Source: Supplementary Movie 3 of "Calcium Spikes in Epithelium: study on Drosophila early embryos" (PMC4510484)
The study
The authors film intracellular calcium in the outer epithelium of living Drosophila embryos, from cellularization through gastrulation and germ band elongation, and perturb it chemically and physically.

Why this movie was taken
It compares a control embryo injected with water (top, "Control") with an embryo injected with the calcium chelator EDTA (bottom, "EDTA"). The solution went into the extracellular space between embryo and envelope at the end of cellularization, and imaging began shortly after. The dose is probably 100 mM, as in the matching figure, but is not printed. Green is calcium green dextran, a dye injected earlier that brightens when calcium rises; no reference dye is shown, so brightness may also reflect dye load. Spinning disc confocal, plane near the apical cell surfaces. The printed clock runs from 0 to 51 min, apparently about 1 min per frame. No scale bar is visible.

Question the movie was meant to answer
How do the cells, the tissue and the calcium signal behave over this period with EDTA, compared with the water control?

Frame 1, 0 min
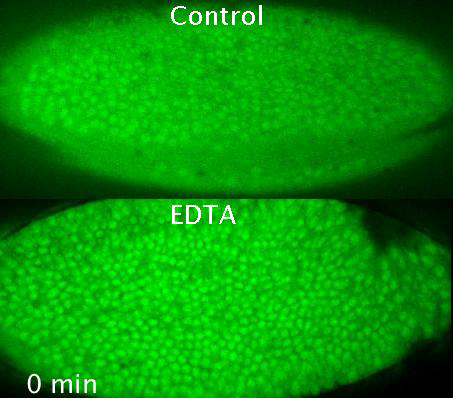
The early fly embryo is a single epithelial sheet wrapped around yolk. Cellularization has just enclosed each cortical nucleus in its own cell, and neighbours are held together near their apical ends by E-cadherin, whose extracellular domains need bound calcium to stiffen and adhere. Those junctions link to actomyosin, so in normal gastrulation cell contraction can fold the sheet and cell rearrangement can lengthen the germ band. EDTA in the fluid around the embryo should strip calcium, and also magnesium, from the outer face of the cells. The experiment therefore tests adhesion and force transmission, and whether cytosolic calcium depends on the external supply.

At this point both embryos still have a largely continuous sheet. In the EDTA embryo, closely packed cells each show a rounded bright centre, probably dye in the cell body or nucleus, with dimmer borders, so wholesale dissociation has not occurred. One end, however, already has a dark indentation and a ragged margin, with stretched-looking cells nearby; this could be early detachment, injection damage or a fold. The control is smoother, with a blurred band along one flank that may lie out of focus. The EDTA embryo's stronger calcium green signal cannot yet be read as higher calcium, because dye load and focus may differ.

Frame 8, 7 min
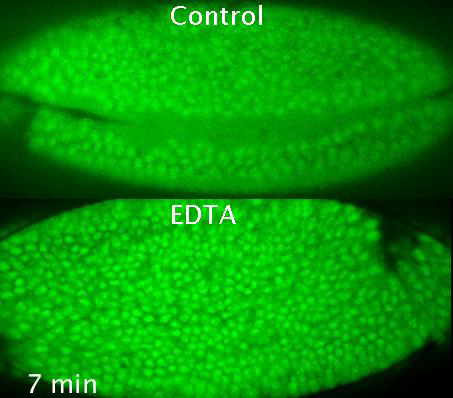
The control embryo appears to be gastrulating. Its smooth band is probably the ventral mesoderm, where apical constriction and basal movement of nuclei would leave the imaged plane without rounded cell centres. Dark clefts mark both ends of the band, and the one that was indistinct at the start has sharpened steadily, as expected if the sheet is folding inward under tension carried from cell to cell by adherens junctions. Cells on both sides shift together toward one flank, so the embryo is also rolling and the band's shift isn't furrowing alone. Along the long axis, cells stream toward one pole, fastest near it at about half a cell diameter per minute, so the imaged sheet lengthens by nearly 1% per minute. This is probably early germ band extension, which in other embryos is helped by the pull of the invaginating posterior gut (PMC4636290).

The EDTA sheet still holds together and deforms as a unit: cells drift apart toward both ends, at a slightly lower stretching rate, while the sheet narrows. It shows no comparable band, though its ventral side may face away. The notch has narrowed into a transverse cleft and cells beyond it are clearer, which favours a fold, perhaps the cephalic furrow, over spreading detachment. Cells elsewhere look slightly rounder, perhaps from early loosening. Neither embryo shows a clear tissue-wide change in calcium green signal.

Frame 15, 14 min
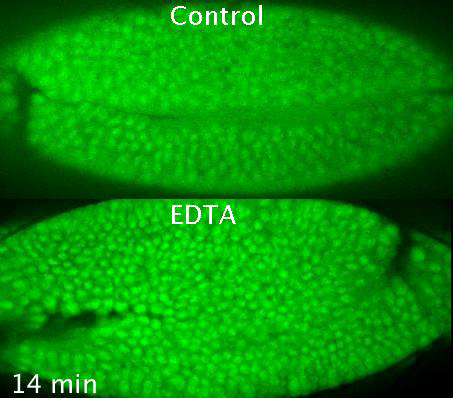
The control embryo is completing ventral furrow closure while its axis lengthens fastest. The smooth mesodermal band has narrowed until the flanking ectoderm nearly meets along a fine midline seam, so constricting cells are probably still pulling their neighbours through intact junctions. From about 10 min a second cleft deepens across the band's end. Tissue streams away from it toward the opposite pole, at up to two thirds of a cell diameter per minute, and narrows across the axis as it stretches by 1 to 2% per minute. That is the pattern of germ band extension, so the cleft is probably the cephalic furrow and the tissue is heading posteriorly.

The EDTA sheet also stretches lengthwise and narrows, at about 1% per minute, but it is losing cohesion locally. By 12 min small gaps open between cells near the end opposite the notch, and within two minutes they enlarge and partly merge into a ragged slit edged by rounded, separate cells. Cells near this end move outward faster than those near the notch, so it is probably posterior. Weakened E-cadherin junctions probably give way there under tissue tension. A smooth strip beside the slit, emerging from about 10 min, resembles the control's mesoderm, so this may be a ventral furrow tearing as it forms. The notch narrows further, again favouring a fold.

Cells bordering the slit look bright, but rounding or focus could explain that; calcium green shows no clear tissue-wide change in either embryo.

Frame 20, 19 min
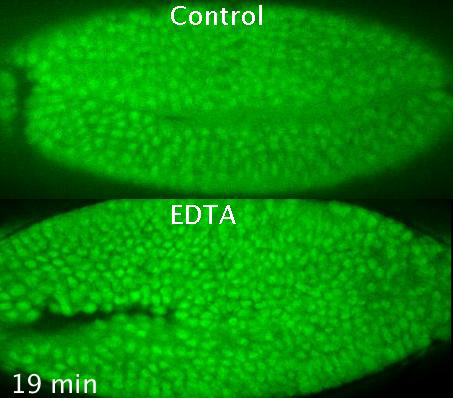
The control embryo is sealing its ventral midline. The seam fades from its anterior end, leaving only a short groove where ectoderm from both sides has nearly met, so the internalising mesoderm has probably passed below the imaged plane. The presumed cephalic furrow stays deep and straightens as cells fold into it. The opposite notch shallows, perhaps as germ band extension, still stretching the sheet by nearly 1% per minute, moves tissue toward that pole.

In the EDTA embryo, gaps join cell by cell until the slit runs unbroken, bordered by beaded, rounded cells. Its inner end advances by only about one cell, so the opening grows mainly by merging and modest widening along a line already set by 14 min. The adjacent smooth strip narrows. This favours a ventral furrow with poorly joined lips over a freely spreading tear; contraction is probably still drawing tissue inward despite weakened junctions. The sheet keeps stretching lengthwise at about the control's rate, so it still moves collectively. The far notch, already shrinking at 14 min, loses its dark cleft by 19 min as the trunk-side lip slides poleward and cells from both sides come into one surface. If this is the cephalic furrow, it has probably unfolded or been pulled flat, whereas the control's fold persists.

Calcium green shows no sustained tissue-wide change in either embryo.

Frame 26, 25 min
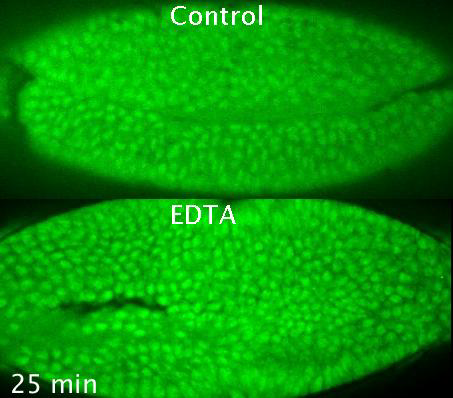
The control embryo is still folding and rearranging as an intact sheet that lengthens by about 1% per minute while narrowing across the axis. Its short central groove fades, but from about 21 to 22 min a cleft opens at the pole opposite the presumed cephalic furrow and steadily lengthens along the ventral midline between smooth, joined lips. This may be late furrowing, or a fold where germ band movement compresses the tissue.

In the EDTA embryo, axial stretching slows sharply from about 22 min, although it had kept close to the control until then. The sheet between the slit and one flank instead shifts sideways toward that flank, by about a fifth of a cell diameter per minute. Intercalation or posterior pull may be failing as junctions weaken. The slit halves in area, mainly as the dark pocket at its polar end shrinks, while its inner tip barely moves. Partial closure argues against a freely spreading tear: tissue is probably still being drawn together, although a change in depth could mimic sealing. The remaining lips stay jagged and beaded, consistent with weakened junctions. Away from the slit, many cells look rounder with darker borders, suggesting broader loosening, though normal mitotic rounding could contribute.

Calcium green shows no clear tissue-wide change in either embryo.

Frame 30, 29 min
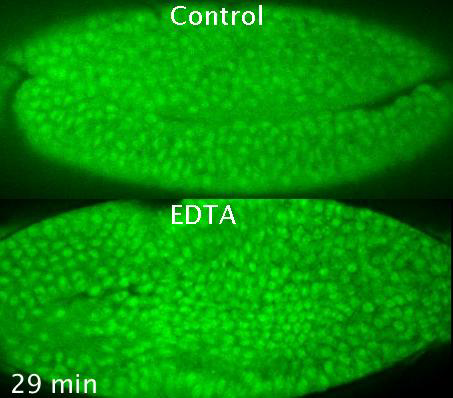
The EDTA embryo's slit is now nearly closed. A rounded cell fills its inner tip by 27 min, then the lips converge along the remaining length, leaving only small dark pockets between beaded cells by 29 min. Closure from both ends supports a poorly joined furrow being drawn together rather than a spreading tear. It doesn't show that E-cadherin adhesion has recovered, because loose cells can be pushed into contact, and the lips may also have changed depth. Axis elongation has stopped: the sheet now shortens slightly along its length, with cells at the slit-side pole sliding back, and tissue keeps shifting toward one flank. On that flank an indentation deepens from 28 min, with a smoother zone inside it. It may be a buckle where sheet is compressed, or local loss of cohesion.

In the control, elongation continues at about 0.6% per minute, and the polar cleft lengthens along the midline until it nearly meets the remaining central groove. Its lips stay continuous, but one now bulges into rounded cells near the pole. Rounding there without chelator probably reflects mitosis or compression, so roundness alone is weak evidence of EDTA damage. The gap at the presumed cephalic furrow narrows as tissue on its two sides draws together.

Calcium green shows no clear tissue-wide response in either embryo.

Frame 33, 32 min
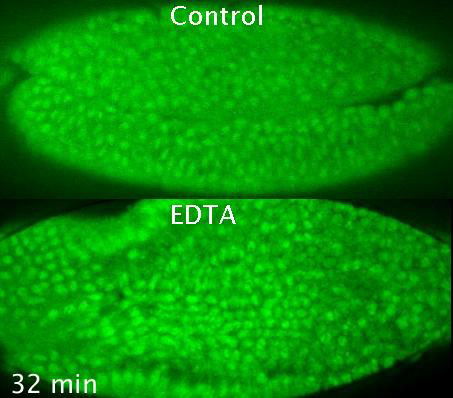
The EDTA embryo is buckling strongly at one flank, and the buckle travels. Its deepest point runs along the flank toward the slit-side pole by one to two cell diameters each minute, much faster than the cells themselves move, as it deepens to nearly two cell diameters and the flank withdraws from the envelope. A fold made by one fixed group of cells would not move this way, so a contraction or a pressure-driven crease is probably passing through the sheet. Cells lining it lose their separate outlines and merge into a smooth, bright rim. A continuous rim, without the beaded edges of the earlier slit, favours steeply tilted cells over detachment, though a deeper tear is not excluded. Its bright signal is local and probably reflects overlapping cells rather than raised calcium. A dark furrow also sharpens along the opposite flank. Between them, many cells are elongated along the embryo's long axis, so the sheet is probably still transmitting tension. The slit almost disappears by 30 min, but one small pocket is clear again at its inner tip by 31 to 32 min, so closure is incomplete.

In the control, the central groove fades and the cleft shortens back toward the pole, correcting the impression of steady lengthening. Its lips stay joined, with more rounded cells along one side. Calcium green shows no sustained tissue-wide change.

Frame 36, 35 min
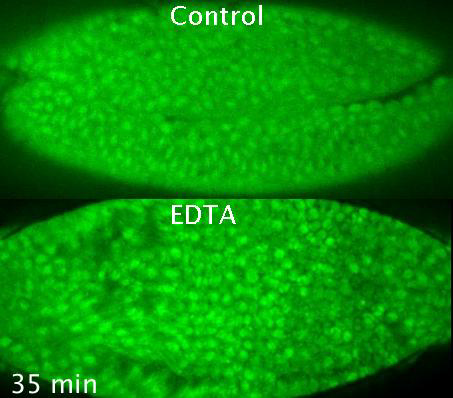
The EDTA embryo's buckle runs out toward the slit-side pole while the sheet it crossed becomes disordered. The inward bow keeps moving poleward, shallows from 33 to 34 min, and lies almost against the envelope by 35 min, so it was a transient wave and not a lasting morphogenetic fold. In its wake, irregular dark spaces broaden between blurred cells, and the small pocket at the old slit tip spreads into a diffuse dark area. Tissue on the two sides of these spaces moves apart along the axis, so loosened contacts are probably being pulled open, although uneven depth could darken some patches. The sharp furrow on the opposite flank likewise gives way to ragged dark patches.

A second front of disorder appears at the end that had the notch. From about 33 min, small bright rounded cells stand out there against darker surroundings and become more numerous by 35 min. Cells nearer the middle still keep some lengthwise alignment. Contacts are therefore failing from more than one place and not only around the slit.

The control stays continuous. Its cleft barely changes and keeps an unbroken row of rounded cells along one lip, and a small pit reappears in the central groove. Calcium green shows bright individual cells in the EDTA embryo but no clear tissue-wide rise in either; the darker notch end could reflect spaces or depth as well as lower calcium.

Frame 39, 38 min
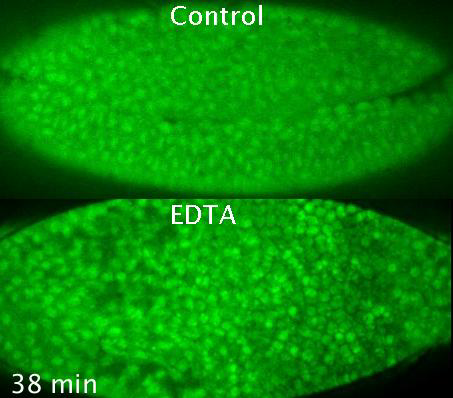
The EDTA embryo is passing from local gaps to general disorder. Along the flank that had buckled, the remaining smooth rim breaks up into separate rounded cells by 37 to 38 min. The dark spaces beside it and at the old slit tip change shape and become crossed by blurred cells without closing cleanly. Lengthwise alignment is now largely gone from the central cells. The sharpest break-up is at the opposite end, where the notch had been: bright round cells of unequal size stand apart against a darker background, while cells toward the slit-side pole look blurred and more evenly bright. Weakened E-cadherin junctions probably let cells round up and slip past one another, so contraction no longer pulls the sheet coherently. Mitotic rounding may add to this, and uneven depth to the dark patches. The cells still fill the envelope, so this is loss of order rather than dispersal.

The control stays joined and keeps lengthening. Its central pit and cleft persist, while the notch at the opposite pole shallows and the cleft's polar lip blurs, probably as tissue there curves deeper. Its calcium green signal stays steady. The EDTA sheet has dimmed by roughly a tenth or more relative to it, most at the notch end. Darker space between cells explains part of this, and depth or dye loss could contribute, so it isn't proof that cytosolic calcium fell.

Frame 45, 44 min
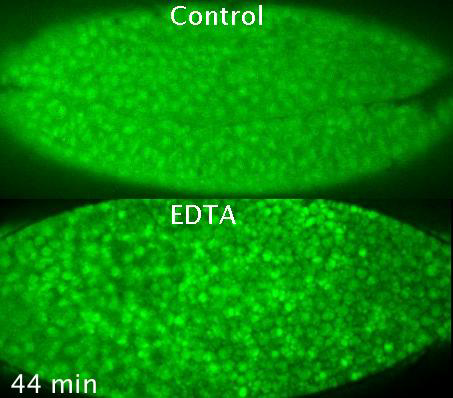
The EDTA embryo is becoming a crowded layer of loosely held, rounded cells instead of reorganising as an epithelium. The dark spaces along the formerly buckled flank and near the old slit tip break up from about 40 min and are largely occupied by separate cells by 44 min. Scattered bright, rounded cells, first clear at the end that had the notch, now spread through the middle of the sheet, and many dim, dark-bordered cells become distinct around them at the notch end. No folded lip or lasting aligned row reappears, so loose cells have probably shifted or been pushed into the spaces, without evidence that E-cadherin junctions have re-formed; cells moving into the imaged plane could also fill them. Axial stretching is only about a third of the control's.

The control is still elongating. Its central pit fades by about 41 min, and from 42 min the midline cleft tightens into a fine seam reaching inward from the pole. The rounded cells along its lip lose their beaded outline by 44 min, consistent with reversible mitotic or compressive rounding, although that lip may also have changed depth. The opposite polar notch sharpens again.

Calcium green stays steady in the control. In the EDTA embryo its average stays lower than at the start while brightness varies more from cell to cell, a mixture that depth, dye loss and cell-specific calcium could all produce.

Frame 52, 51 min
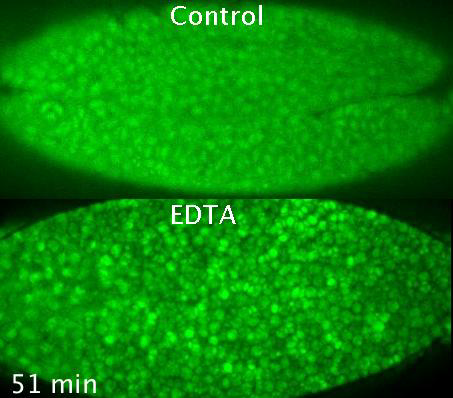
The EDTA embryo remains a crowded population of rounded cells rather than a working epithelium. From about 48 min more cells stand out as separate spheres of unequal size with dark surroundings, and bright cells keep changing neighbours without forming lasting rows, lips or folds. The central cells drift together toward the end that had the notch, by about a quarter of a cell diameter per minute, but the sheet no longer lengthens. Weakened E-cadherin contacts probably cannot anchor contraction, so movement no longer becomes tissue shape change. Division, cell fragmentation or different depths could explain the mixed sizes.

The control continues remodelling as one sheet and still lengthens slowly, by about 0.5% per minute. The inner part of its fine midline seam fades by 48 min, leaving a shorter, curved groove with joined lips toward the pole, so tissue there is probably sealing or moving in depth. Near the anterior end, a small ring of cells sharpens, perhaps around a pit or a dividing group.

Several small groups of cells brighten in the EDTA embryo from about 47 to 49 min, in the slit-side half and in the middle, but overlapping or drifting cells could cause this. Against a steady control, the EDTA tissue ends 15 to 20% dimmer on average, partly because dark space now separates its cells. The movie therefore links EDTA to failed tissue cohesion more clearly than to altered cytosolic calcium.

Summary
The early fly embryo is one epithelial sheet whose E-cadherin junctions need extracellular calcium and carry actomyosin tension from cell to cell. The control used that coupling throughout. Its smooth, probably mesodermal band narrowed to a short groove by 19 min, tissue streamed away from the presumed cephalic furrow toward the posterior pole, and the imaged sheet kept lengthening (up to 2% per minute near 7 to 11 min, about 0.5% per minute at the end) while staying joined.

The EDTA embryo began as a packed sheet with a notch, probably its cephalic furrow. It also stretched lengthwise, by up to about 1% per minute, until about 22 min, even as gaps from 12 min merged into a beaded slit at the presumed posterior midline. The notch flattened by 19 min. Elongation then stalled, the slit nearly closed by 29 min, and a buckle travelled along one flank to the slit-side pole (28 to 34 min), leaving dark spaces behind it. Disorder also spread from the notch end from about 33 min, alignment was largely lost by 38 min, and by 51 min the embryo was a crowd of rounded, unequal cells. Weakened adhesion probably let contraction separate cells instead of shaping the sheet.

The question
The movie answers this partly. It is clear for tissue behaviour: the water control folds and elongates as a joined sheet, whereas the EDTA tissue gaps from 12 min, stops elongating from about 22 min and is disordered by 38 min. It is weak for calcium. The control's calcium green signal is steady. The EDTA tissue ends 15 to 20% dimmer relative to it, mostly late, but cell bodies dim less (about 5 to 15%) and their brightness becomes more varied. Dark spaces, depth, dye loss and lower calcium cannot be separated without a reference dye. No control cell flashes clearly above its neighbours, although such cells appear in the study's other untreated embryos; at one frame per minute and low contrast this is weak evidence of absence. Failed E-cadherin adhesion fits but was not imaged. EDTA also binds magnesium, only one embryo per condition is shown, and injection damage is possible. Stretch is measured in one plane of a curved, rolling embryo.

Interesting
1. The EDTA sheet elongated at close to the control's rate for about 10 min after its slit opened, then stalled. Remaining contacts may still transmit force until enough fail. I am moderately confident. Imaging E-cadherin, myosin and membranes in depth, with laser cuts to measure tension, would test this; calcium or magnesium add-back would identify the ion.

2. The EDTA buckle moved through the tissue at one to two cell diameters per minute, so it was not one fixed fold. It may be a contraction wave, or a crease in compressed sheet; elongation and mitotic domains together can buckle this epithelium when the cephalic furrow is missing (PMC12527948). Its movement is clear, its cause is not. Imaging myosin and yolk flow would separate the two.

3. Control cells along one cleft lip form a beaded row (29 to 38 min) that is smooth by 44 min, and late EDTA cells vary in size and brightness. Mitosis could contribute to both, but so could compression, or fragmentation and death. Confidence is low. Histone and membrane imaging, a death reporter, and embryos without string (cdc25) function would test this.

